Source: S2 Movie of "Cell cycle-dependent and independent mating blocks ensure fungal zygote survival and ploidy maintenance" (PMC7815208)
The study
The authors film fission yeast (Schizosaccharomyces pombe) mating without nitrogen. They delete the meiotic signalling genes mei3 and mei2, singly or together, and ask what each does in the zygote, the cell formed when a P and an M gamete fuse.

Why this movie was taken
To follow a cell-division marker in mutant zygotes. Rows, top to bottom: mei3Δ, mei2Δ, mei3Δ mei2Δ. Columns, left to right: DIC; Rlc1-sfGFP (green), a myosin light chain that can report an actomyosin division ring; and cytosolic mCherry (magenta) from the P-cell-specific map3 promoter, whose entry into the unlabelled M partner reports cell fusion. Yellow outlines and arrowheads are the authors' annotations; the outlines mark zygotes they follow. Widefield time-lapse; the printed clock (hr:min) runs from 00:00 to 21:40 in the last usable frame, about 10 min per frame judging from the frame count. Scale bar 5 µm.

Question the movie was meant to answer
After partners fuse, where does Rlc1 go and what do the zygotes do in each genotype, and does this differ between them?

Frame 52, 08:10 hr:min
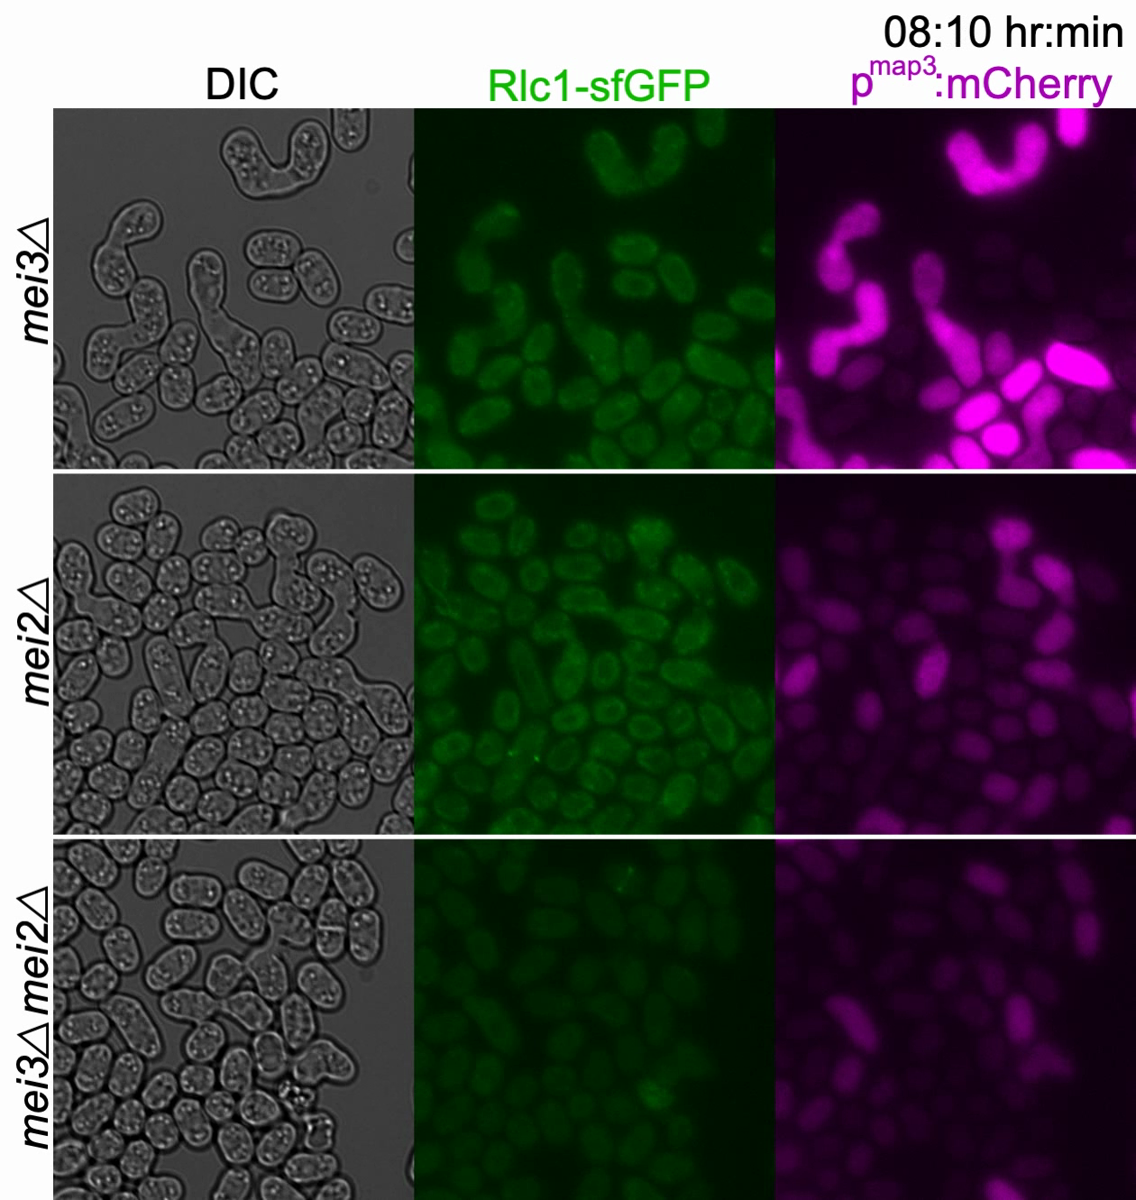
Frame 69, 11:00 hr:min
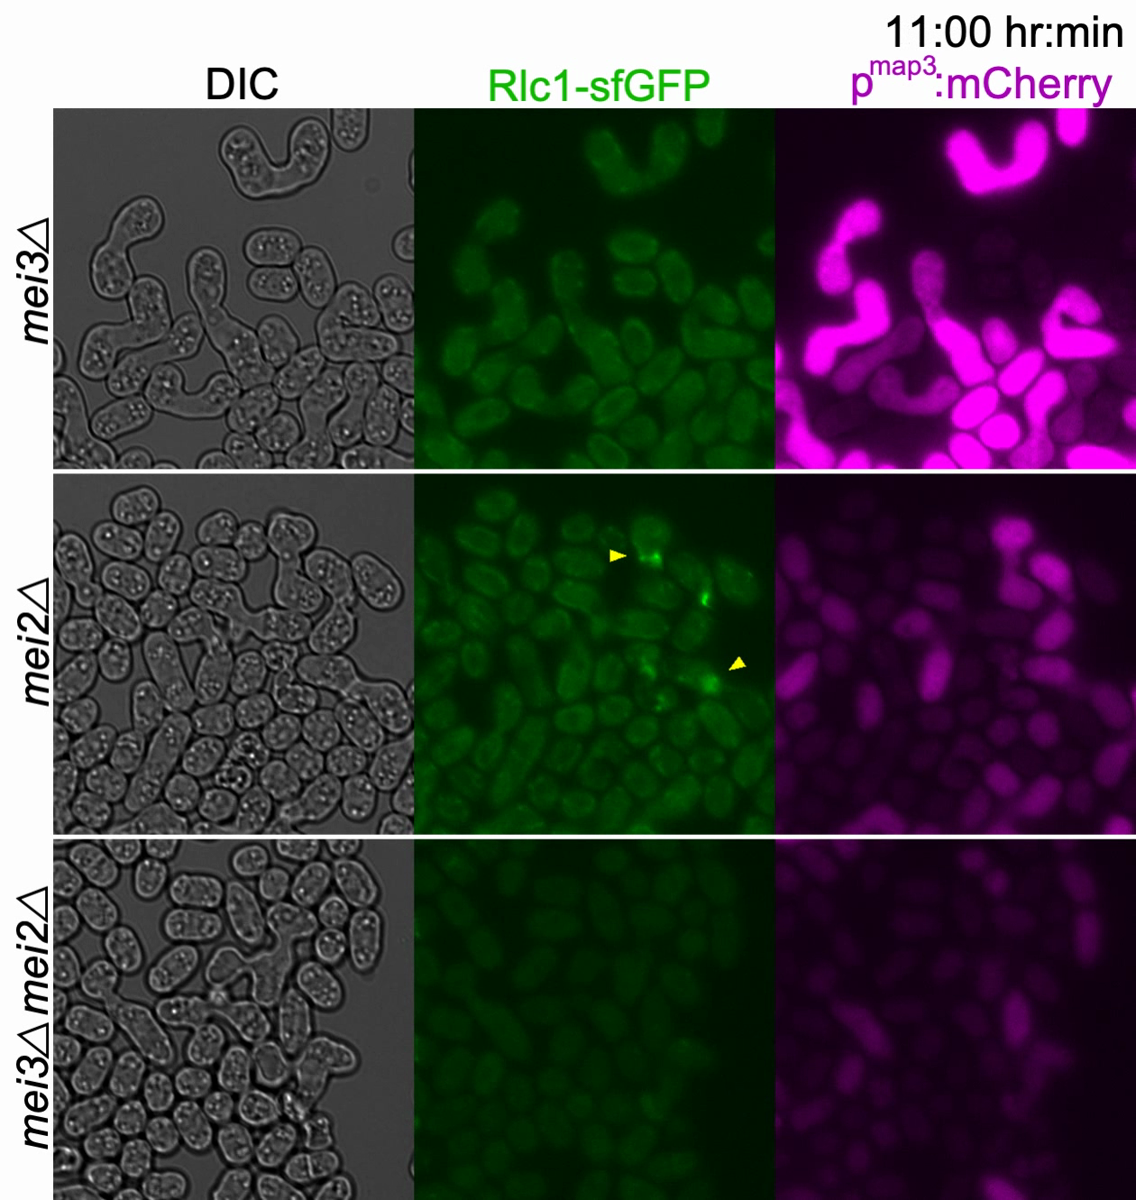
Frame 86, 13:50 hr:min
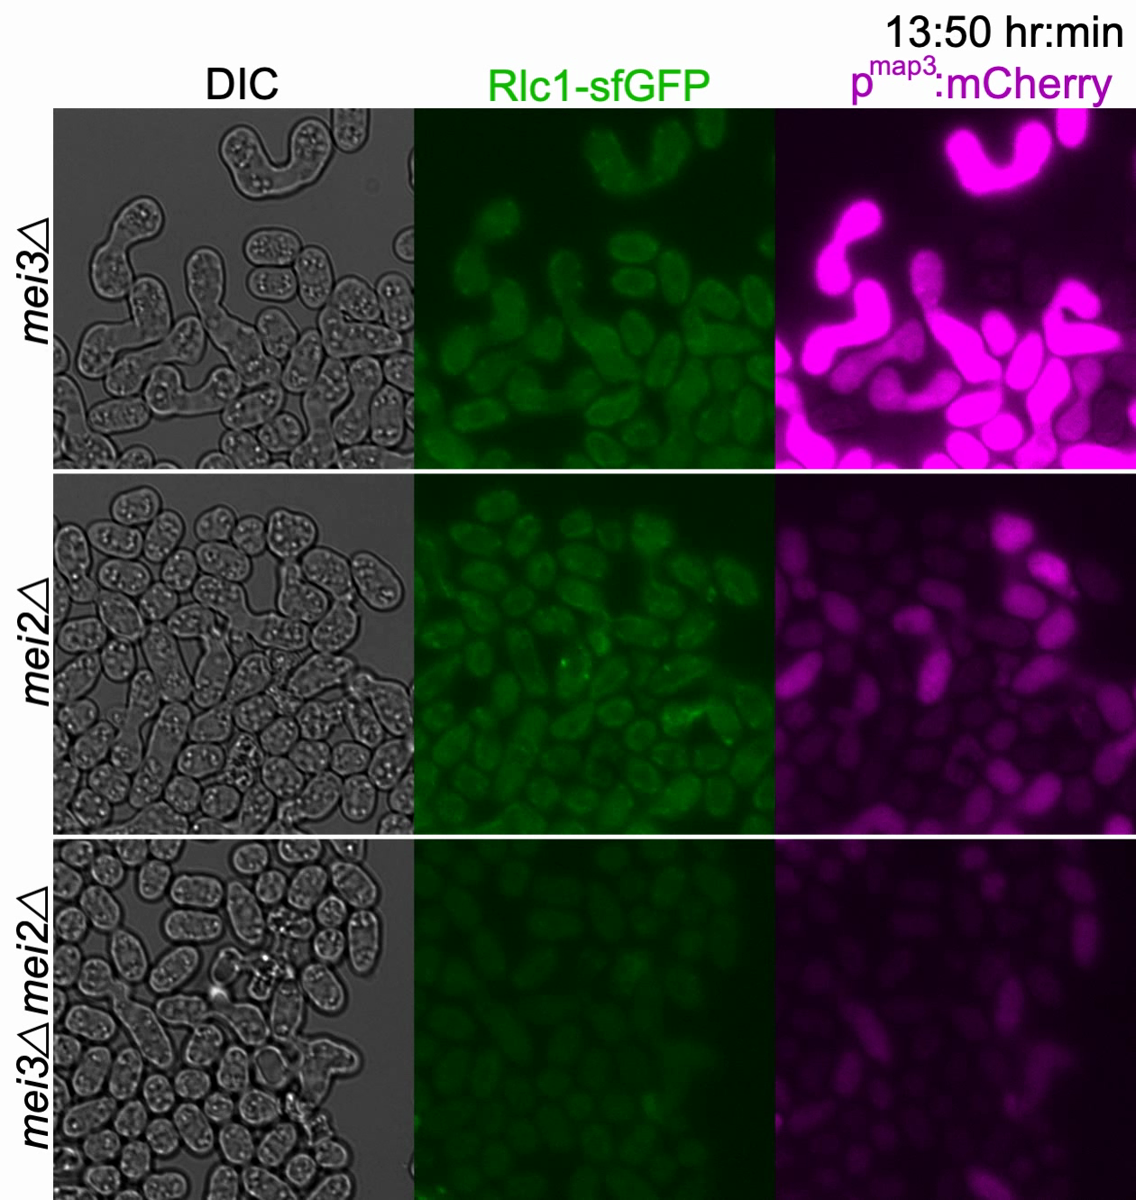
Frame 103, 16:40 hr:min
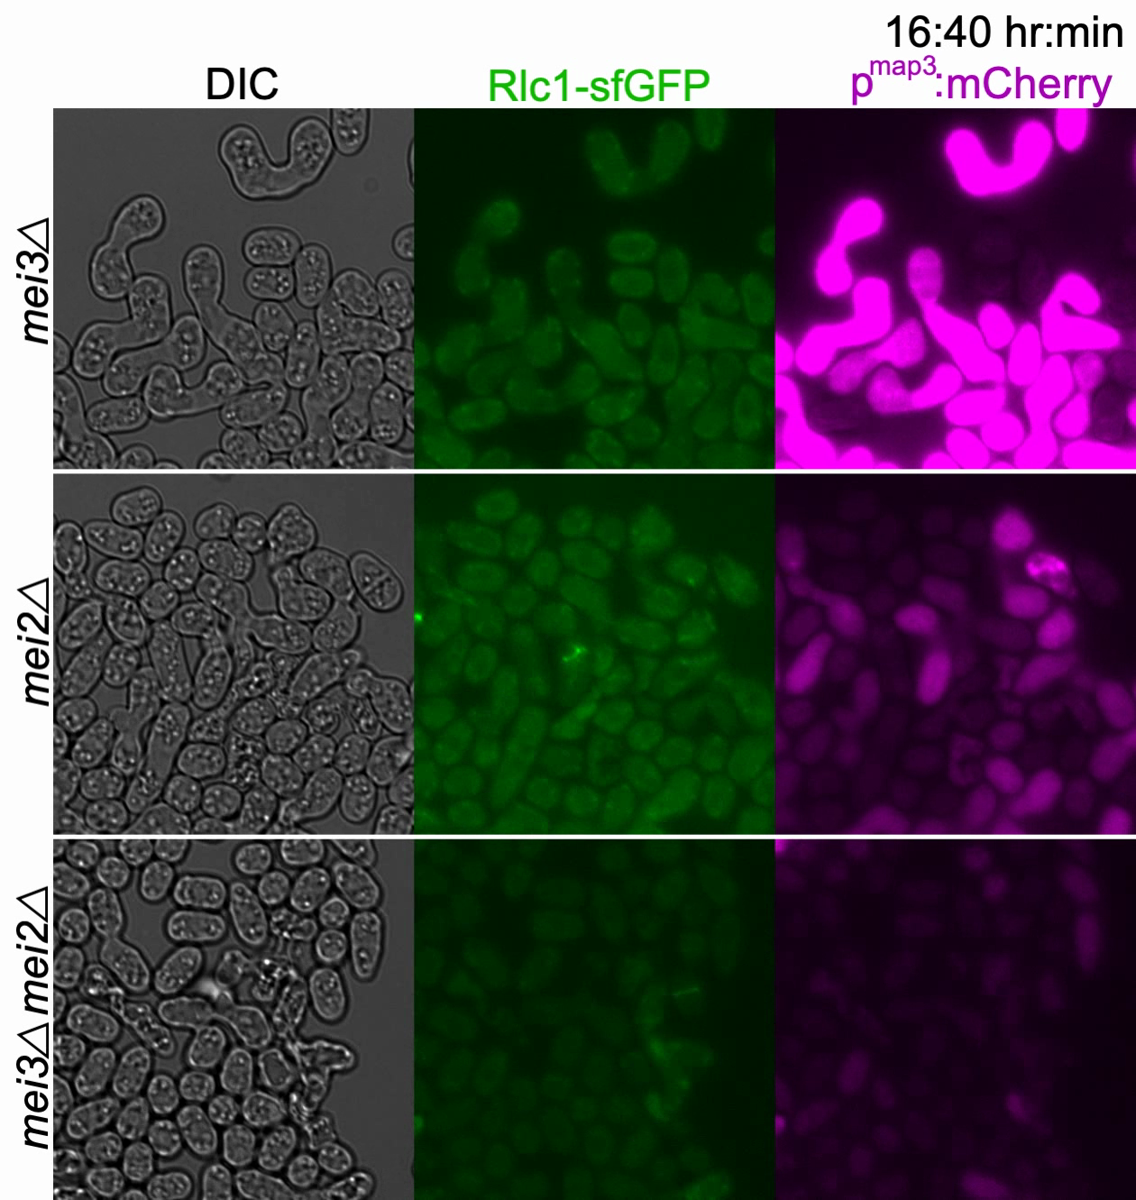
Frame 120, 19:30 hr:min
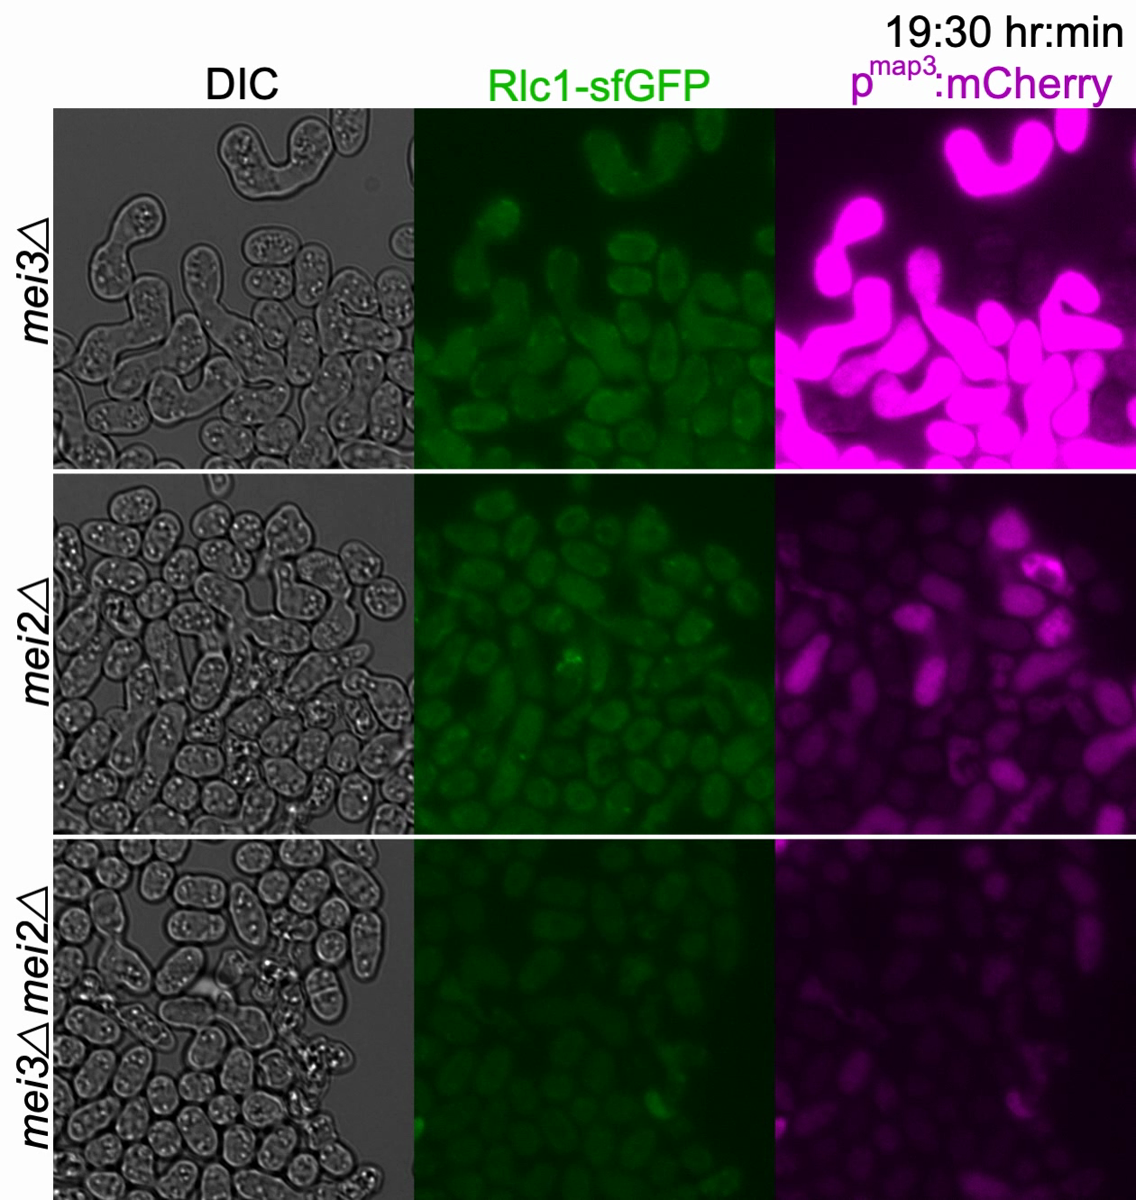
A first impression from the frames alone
Zygotes lacking Mei2 return to division only if they have Mei3. Seen: Rlc1 gathers at the junction of about five mei2Δ zygotes, tightens and is followed by a septum or separation in most. mei3Δ zygotes stay ringless for up to about 20 h, and no followable double-mutant zygote forms a ring. Unmated cells in all three strains do form rings, so the machinery is intact. Known from other work: Mei3 acts by inhibiting Pat1, which frees Mei2. Inference: Mei3 has an output that promotes cell-cycle re-entry without Mei2. The limits are few surviving double-mutant zygotes, dim Rlc1 in that row and one field per strain.

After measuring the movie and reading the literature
Mei3 lets yeast zygotes lacking Mei2 divide
In this movie 5 of 7 fused yeast pairs lacking Mei2 built a division ring, against 0 of 8 lacking Mei3 and 0 of 6 lacking both, which is what the source paper reports and tests in larger samples.

When fission yeast gametes fuse, the zygote normally enters meiosis. The question is what it does without Mei3, Mei2 or both. I counted fused pairs that could be followed in each row: 5 of 7 mei2Δ pairs formed an Rlc1 ring, against 0 of 8 mei3Δ and 0 of 6 double-mutant pairs. In the mei2Δ pairs Rlc1 compacts into a bright bar, mostly at the neck, and DIC shows partition or separation in four of the five; the fifth, bent pair is slow and less clean.

Is the ring after fusion? Partner mCherry steps up before the ring in three of the five, with the first ring signal about 4-7 h later. In the other two the step is not clear, and fusion rests on the open neck in DIC. Two fused mei2Δ pairs never showed a ring.

What speaks against reading too much into the movie: four of the six double-mutant pairs lyse. The contrast with mei2Δ has p = 0.021 with all six but 0.17 with the two survivors, and at the paper's one-third rate 0 of 6 would occur by chance about 9% of the time. The mei3Δ comparison is firmer, p = 0.007. Dimness is not the cause, because unmated cells in the double row show rings that the same detector finds. The mei3Δ unmated divisions are all early, so they say little about late competence.

The other movies are compatible on sampled frames, mostly through the authors' arrowed cases.

The observation is therefore confirmed for this field. Cause is not tested in the movie. The inference that Mei3 promotes cell-cycle re-entry without Mei2 is supported by the paper, which states it outright: one third of mei2Δ zygotes divide and virtually none of the others; pat1 deletion leaves division at 37% and it is virtually absent without mei3; DNA reaches 4C only with mei3, and ectopic Mei3 overrides starvation arrest in haploid mei2Δ cells; only mei2Δ diploids septate after pheromone response; forced Puc1 lets some double-mutant zygotes cycle. The legend of this very movie says the ring forms in mei2Δ but not in the others, and the model figure draws Mei3 acting on cyclin-CDK1 apart from Pat1 and Mei2.

An earlier paper described mei2Δ as defective in premeiotic S-phase. Against the source paper, nothing here is new. The target of Mei3 remains open, and this movie does not address it.

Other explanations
1) Lysis or short survival hides division in the double mutant. For: 4 of 6 followed pairs lyse; on survivors alone p = 0.17. Against: mei3Δ zygotes survive and 0 of 8 ring; double-mutant zygotes stay at 2C in flow cytometry. The movie cannot exclude it; with the paper about 3%.
2) Dim Rlc1 hides rings in the double row. Against: rings in its unmated cells have peaks of 3-6. Under 2%.
3) Mei3 acts through Pat1. Not testable here. Against: pat1Δ mei2Δ zygotes divide, the triple does not. Under 3%.
4) The neck signal is the fusion focus. Against: in 3 of 3 pairs with a clear mCherry step the ring comes hours later, and partition follows. Z3 and Z4 lack a clear step. Under 2%.
5) Poor condition of mei3Δ cells. For: their unmated divisions are all early (to frame 39), so the movie tests this poorly. Against: forced Puc1 drives about 15% of double-mutant zygotes into S-phase and 7% into division. Under 3%.

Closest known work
PMC7815208 (opened, the source): the same finding and movie, with larger counts and most of the proposed tests. Nothing in the finding is left as new; mei3 re-expression in double-mutant zygotes was not found there. PMC6170507 (opened): says mei2Δ is defective in pre-meiotic S-phase; it differs in not treating Mei3-dependent zygotic division. PMC5760542 (not opened): by title and abstract, a model of the mitosis-to-meiosis switch. Four searches gave nothing closer.

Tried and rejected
A first detector normalised to a panel percentile flagged thousands of cell-edge maxima in the sparse mei3Δ row; normalising to segmented cell contrast fixed it. A late bar in the double row (frames 96-108) looked like a counterexample but is in an unfused cell. Bright patches in the double row coincide with lysis. The mCherry test of fusion failed to show a clear step in Z3 and Z4. No rate per zygote-hour: most fusion times in the mei3Δ and double rows were not measured.

